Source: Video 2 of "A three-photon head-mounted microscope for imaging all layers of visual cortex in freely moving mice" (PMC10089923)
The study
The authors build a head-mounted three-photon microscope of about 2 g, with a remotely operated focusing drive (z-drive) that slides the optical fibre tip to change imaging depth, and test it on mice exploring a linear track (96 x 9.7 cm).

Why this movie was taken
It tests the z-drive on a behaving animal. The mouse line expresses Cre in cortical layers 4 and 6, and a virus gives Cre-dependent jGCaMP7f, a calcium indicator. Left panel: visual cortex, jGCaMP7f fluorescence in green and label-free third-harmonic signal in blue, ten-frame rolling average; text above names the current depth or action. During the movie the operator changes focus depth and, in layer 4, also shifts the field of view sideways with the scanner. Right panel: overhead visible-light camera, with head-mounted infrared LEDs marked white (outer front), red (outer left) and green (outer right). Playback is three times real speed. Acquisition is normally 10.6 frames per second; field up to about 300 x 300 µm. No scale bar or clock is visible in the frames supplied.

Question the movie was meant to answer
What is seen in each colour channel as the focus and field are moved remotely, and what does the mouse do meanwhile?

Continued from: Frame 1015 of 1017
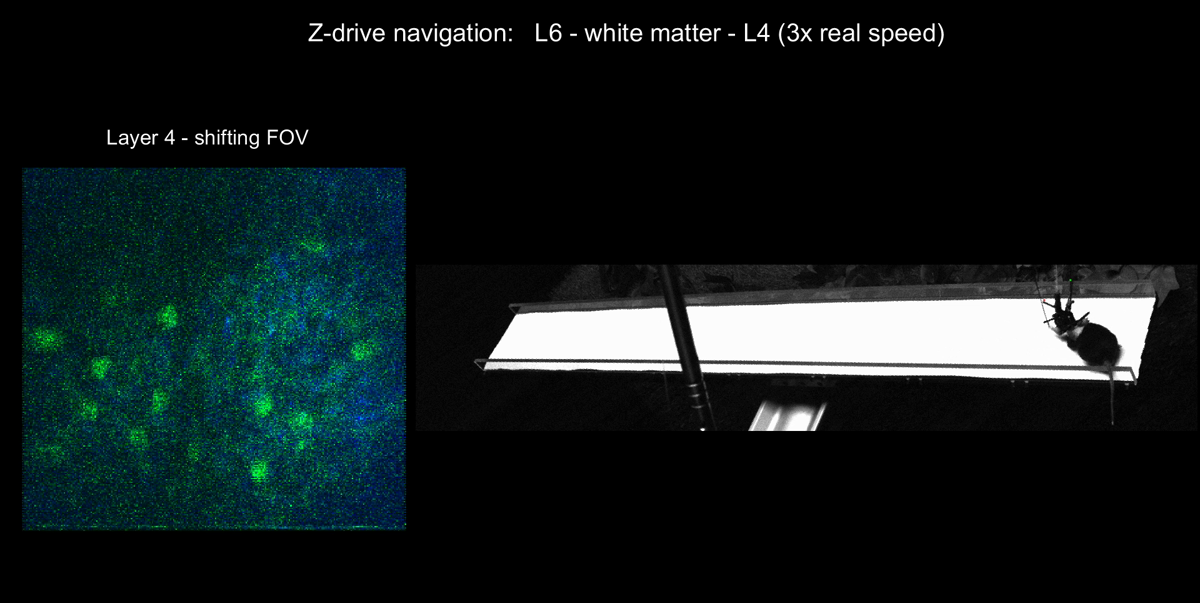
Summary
In this mouse's visual cortex, Cre confines jGCaMP7f to layers 4 and 6, so calcium entry during spiking brightens those neurons. Third-harmonic light arises at optical interfaces, notably in lipid-rich myelin. Times are movie frames, because no clock is shown.

Layer 6 somata fill the early field, and one brightens selectively before frame 130, while the mouse stands. Between 130 and 259, focus enters the fibre zone: somata drop out, third-harmonic signal roughly doubles, and the same neurons then return. From 259 the descent is retraced in reverse to the opening cells (about 303), and focus climbs on through crowded layer 6. Around 430 one layer 6 neuron outshines its neighbours, by firing, moving focus or both. Reflection then floods the view (433–499). Sparse cells exchange above layer 6 (505–589) as the plane creeps on, reflection returns, and a new cluster emerges by 676. From 685 the caption names layer 4, where individual somata brighten at separate moments. The field shifts sideways by about an eighth of its width at 877–909, carrying cells and specks together. The mouse walks early, explores the end corner for most of the second half, and turns around just before the end.

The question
The movie answers this partly. The jGCaMP7f channel clearly shows layer 6 somata (frames 1–430), fewer cells above them (511–589) and a separate layer 4 population (685–1015). The best evidence for calcium transients is in layer 4, where single somata brighten while neighbours and third-harmonic specks hold steady (about 735–795 and 835–890). Most soma exchanges in layer 6 and above it can be explained by moving focus. The third-harmonic channel brightens as somata disappear between 130 and 259, and averaging over that still period brings out oblique bands, probably white-matter fibre bundles; shallower tissue shows only specks and streaks. Later its strongest signal is internal reflection (433–499, 559–682). The mouse walks, turns and explores without visible disturbance from refocusing. Some brightenings coincide with head movements, but no link between neuronal activity and behaviour is established.

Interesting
First, two layer 4 neurons stay bright unusually long: one for roughly five seconds of real time (about 840–890), another for nearly ten (about 885–980), while most neighbours change little. They may fire repeatedly, perhaps driven by thalamic or local input. Confidence is moderate for the first and lower for the second, which brightens as the field moves. Unaveraged traces, with third-harmonic specks as a depth control, repeated across visual stimuli and darkness, would test this.

Second, a few somata persist near the field's edges, mostly in one corner, while focus is in the fibre zone (165–245), and central cells are the first to go and last to return. They could be layer 6b neurons, or layer 6 cells caught by a curved border or curved focal surface. Confidence in their identity is low. A registered depth stack, followed by histology for Cplx3 or Ccn2, would separate these possibilities.

Third, granular jGCaMP7f signal fills the tissue above layer 6 (511–571), where Cre-positive somata should be sparse, as they also are in the study's own depth stack. It may be layer 6 dendrites, which typically send branches toward layer 4 (PMC13113768) and could carry calcium signals of their own, but out-of-focus light contributes. Confidence is low to moderate. Soma-targeted indicator should remove it if it comes from neurites; sparse labelling could trace it to its parent cells.

